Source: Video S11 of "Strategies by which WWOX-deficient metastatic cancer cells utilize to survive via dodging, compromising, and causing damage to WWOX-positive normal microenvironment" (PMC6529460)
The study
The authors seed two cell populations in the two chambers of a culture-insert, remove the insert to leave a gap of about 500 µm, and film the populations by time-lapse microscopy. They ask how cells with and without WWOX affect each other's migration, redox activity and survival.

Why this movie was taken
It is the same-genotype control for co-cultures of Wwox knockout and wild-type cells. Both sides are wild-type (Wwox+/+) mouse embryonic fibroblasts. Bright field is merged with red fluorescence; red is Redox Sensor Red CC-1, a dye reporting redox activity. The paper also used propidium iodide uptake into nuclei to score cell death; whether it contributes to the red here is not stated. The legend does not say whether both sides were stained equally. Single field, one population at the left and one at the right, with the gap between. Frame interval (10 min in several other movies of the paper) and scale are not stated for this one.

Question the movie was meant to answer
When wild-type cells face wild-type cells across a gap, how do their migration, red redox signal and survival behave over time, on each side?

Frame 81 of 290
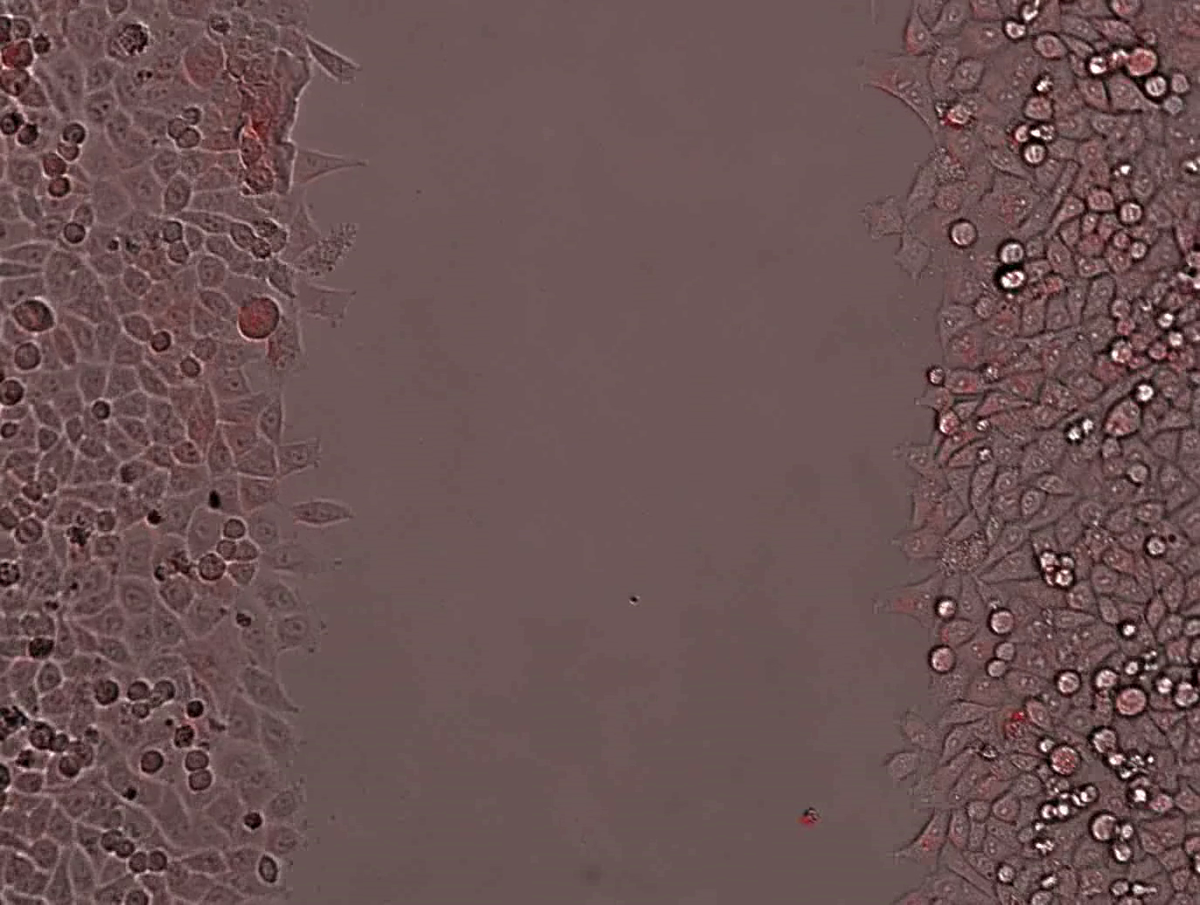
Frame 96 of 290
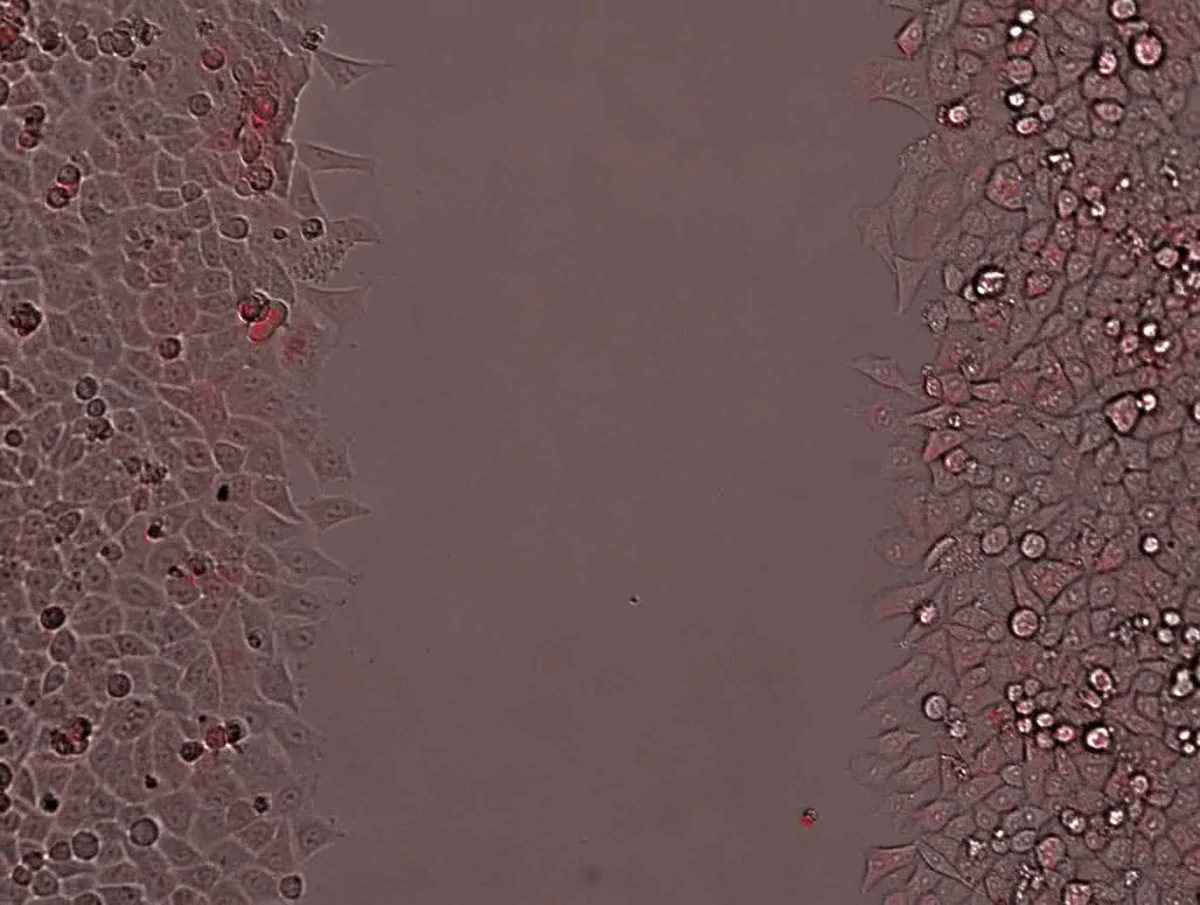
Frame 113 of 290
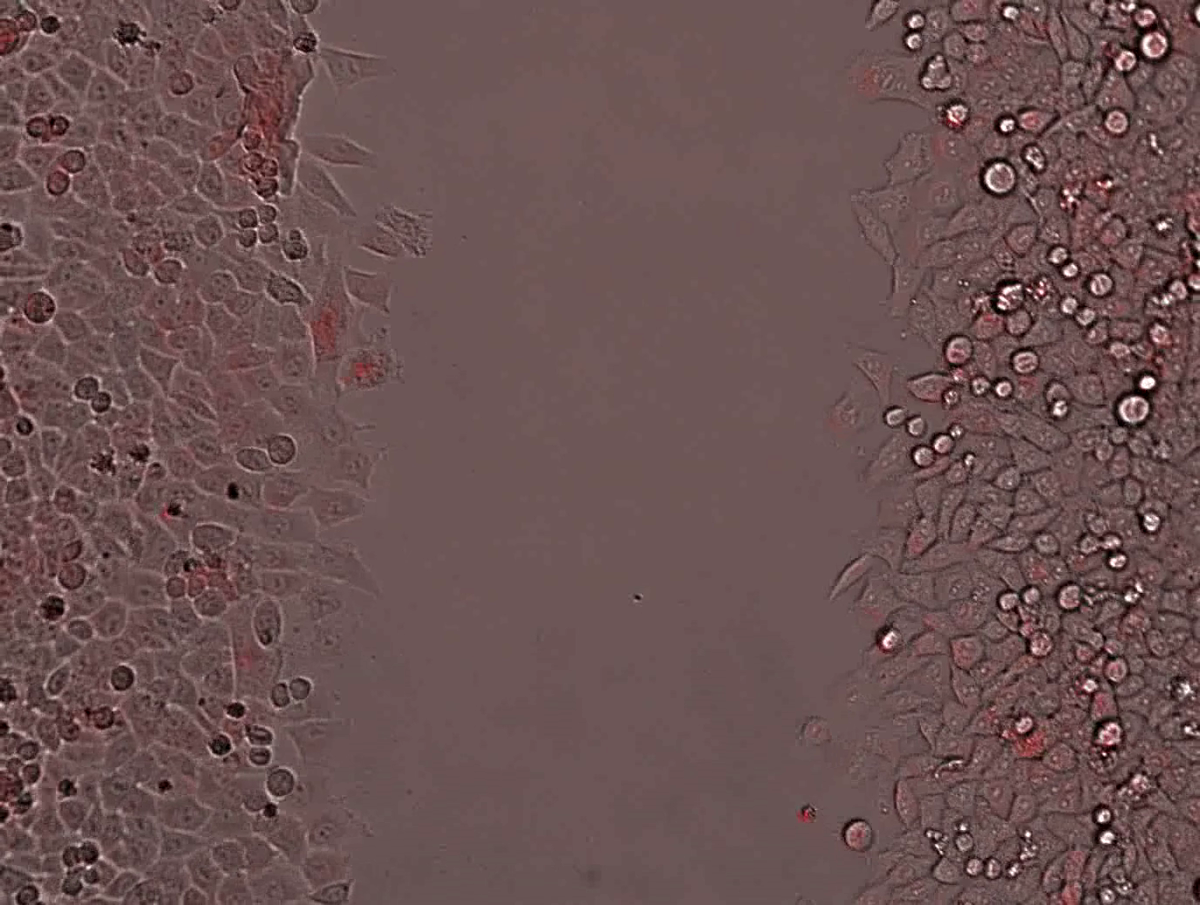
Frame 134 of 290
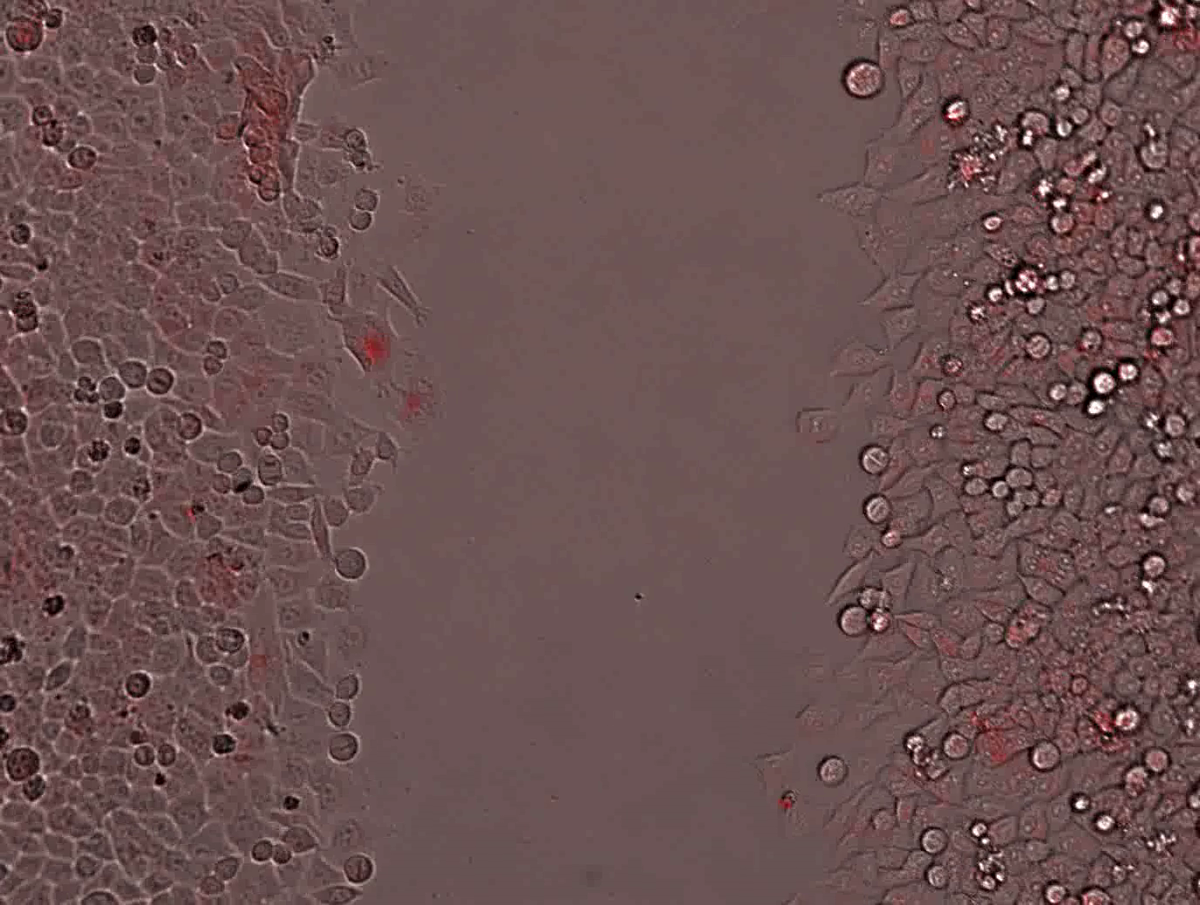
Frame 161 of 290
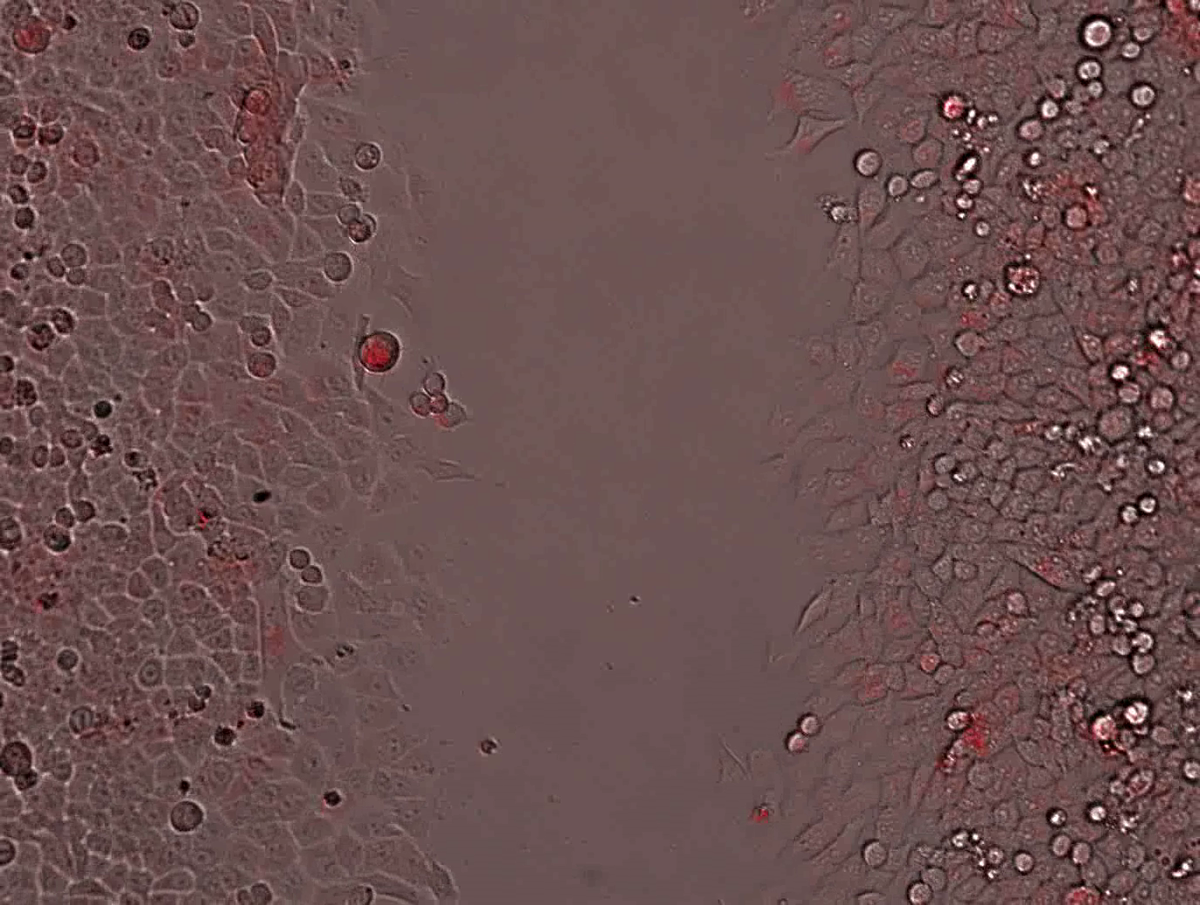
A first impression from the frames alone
One giant cell rounds up three times and keeps failing to divide cleanly. Frames: the dye-rich cell becomes an oversized sphere near frame 79, lobes and re-flattens by about 105-108. It rounds again by about 157, stays round beyond 199, is flat by about 223, and is an oversized sphere again at 289-290. The second round phase looks longer than the first. Inference: repeated mitotic slippage or failed cytokinesis could raise ploidy stepwise while the cell still migrates, which would make it a live example of polyploid cycling in a wild-type control culture.

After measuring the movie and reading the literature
One giant fibroblast repeatedly botches its cell division
In a culture of normal mouse cells, one oversized cell rounded up, split into three and appeared to take all three pieces back, later stayed round for many hours without a clean division, and was a still bigger sphere when filming stopped.

What cannot be tested comes first. Nothing here marks chromatin or spindles, so ploidy, slippage and even whether the later round phases are mitoses remain inference. S1 and S5 were not usefully searched, so no link to WWOX genotype can be drawn.

The observation itself holds. One dye-rich cell at the left front rounds up three times and is the same cell: red-only tracking is continuous from frame 82 to 288 and bright-field crops link each stage.

Round 1 is the strong part. A smooth sphere, 20.5-21 px in radius against 15-15.5 px for one neighbour, cleaves in three at frame 88. Three red spheres persist through 95; two join at 96-97 and the third at 98-100. A grey pair alongside has no red. The best reading is tripolar cleavage with regression of the furrows. Of four multi-way cleavages examined, only this one clearly re-merged: two did not and one is unresolved. Dye totals do not settle it; they include the companion cell and fall after frame 101.

Round 2 is longer but ambiguous. The cell is tracked as a circle for 61 frames, against a median of 5, and re-spreads by about 220. At frame 185 a blebbing red body appears at its edge and later leaves. It could be a tiny daughter, a fragment, or a flat neighbour that rounded up there. Two other objects stayed round for 73 and 90 frames, so long rounding does not prove mitosis. Round 3 is two frames of a 25 px sphere; its outcome is unknown.

Size is unusual, not unique: 12 of 403 tracks reached 18 px, and that detector gave this cell 18 rather than 21 px in round 1. The companion cleaves into several lobes at 159-161 and, by a faint red link, becomes a larger sphere that dies at 282. A right-front giant divides in three at 138. In one region of S9, on the wild-type side, one giant divides, one dies and one stays round.

The paper does not report this; Fig. 6b, c averages each side. The kinds of event are known from polyploid cancer cells and tetraploid MEFs. What is left is one well-resolved case. Volume ratios of roughly 2.5 to 4 fit rising ploidy but are not DNA content; an H2B reporter would decide.

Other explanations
1. Different cells mistaken for one (0.05). For: crowded front, many round floaters. Against: red-only tracking is continuous and each stage links frame to frame. 
2. The three spheres only crowd together and not all re-merge (0.12). For: an unrelated grey pair appears at the same place, and the dye total drops by frame 104-108. Against: the grey pair has no red, and three red blobs become one bright blob by frame 100 with no red left outside it except the companion. 
3. Round 2 is stress, dye toxicity or partial detachment, not mitosis (0.4). For: slow contraction from 136, retraction fibres, bright dye, two other round objects held for 90 and 73 frames (18 and 17 px). Against: the cell re-spreads and survives. 
4. The small body at 185 is a neighbour rounding up, not a fragment or daughter (0.45). For: a flat neighbour lay there at 183-184 and disappears as the body appears. Against: it is red at once and joined by a narrow red neck until about 204, though red overlap from the bright cell cannot be excluded. 
5. Engulfment or fusion with a neighbour adds to size (0.15 as contributor). For: a round cell lies on it at 65-77. Against: that cell seems to move off and flatten at 76-78.

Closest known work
Nearest opened: PMC6721694 (passages read). Long-term imaging of heat-shocked MGC-803 and MCF-7 cells: slippage, cytokinesis failure and fusion make polyploid cells that then divide in two, divide multipolarly or die; spontaneous cases occur in controls. Same: the kinds of event and their order. Differs: human cancer cells, mostly heated. 
PMC3208627 (passages read): cytochalasin-made tetraploid MEFs filmed; tripolar mitosis shown; 12% multipolar spindles in p53+/+ and 48% in p53-/-. Same: MEFs, tripolar division. Differs: tetraploidy was induced; the passages read do not follow one cell through three round phases. 
Not opened, abstract only: PMC13147676 (spontaneous genome doubling in MEFs); PMC4891019 (cytokinesis regression then multipolar mitosis after chrysotile); PMC3248137 (fused mouse fibroblasts and multipolar mitosis); PMC9960874 and PMC4089188 (repeated slippage and asymmetric budding in giant cancer cells). 
Left as new: one individual record in an untreated MEF of three-way cleavage undone, then two more round phases. This is a case, not a principle.

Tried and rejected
Splices or repeated frames: only 12-frame keyframe peaks. Three spheres as different cells: not supported by red-only tracking. Grey spheres at 100-102 as unmerged daughters: no red in them. Cell-in-cell entry at 65-79: the overlying cell seems to leave, not proven. Dye total as a measure of mass or of conservation: too contaminated by the companion and falls after 101, so not relied on. First circle detector stopped at frame 106 on time; replaced at half resolution. Not done: count of all giants and their fates, search of S1 and S5, size fits for the right-front and S9 giants.

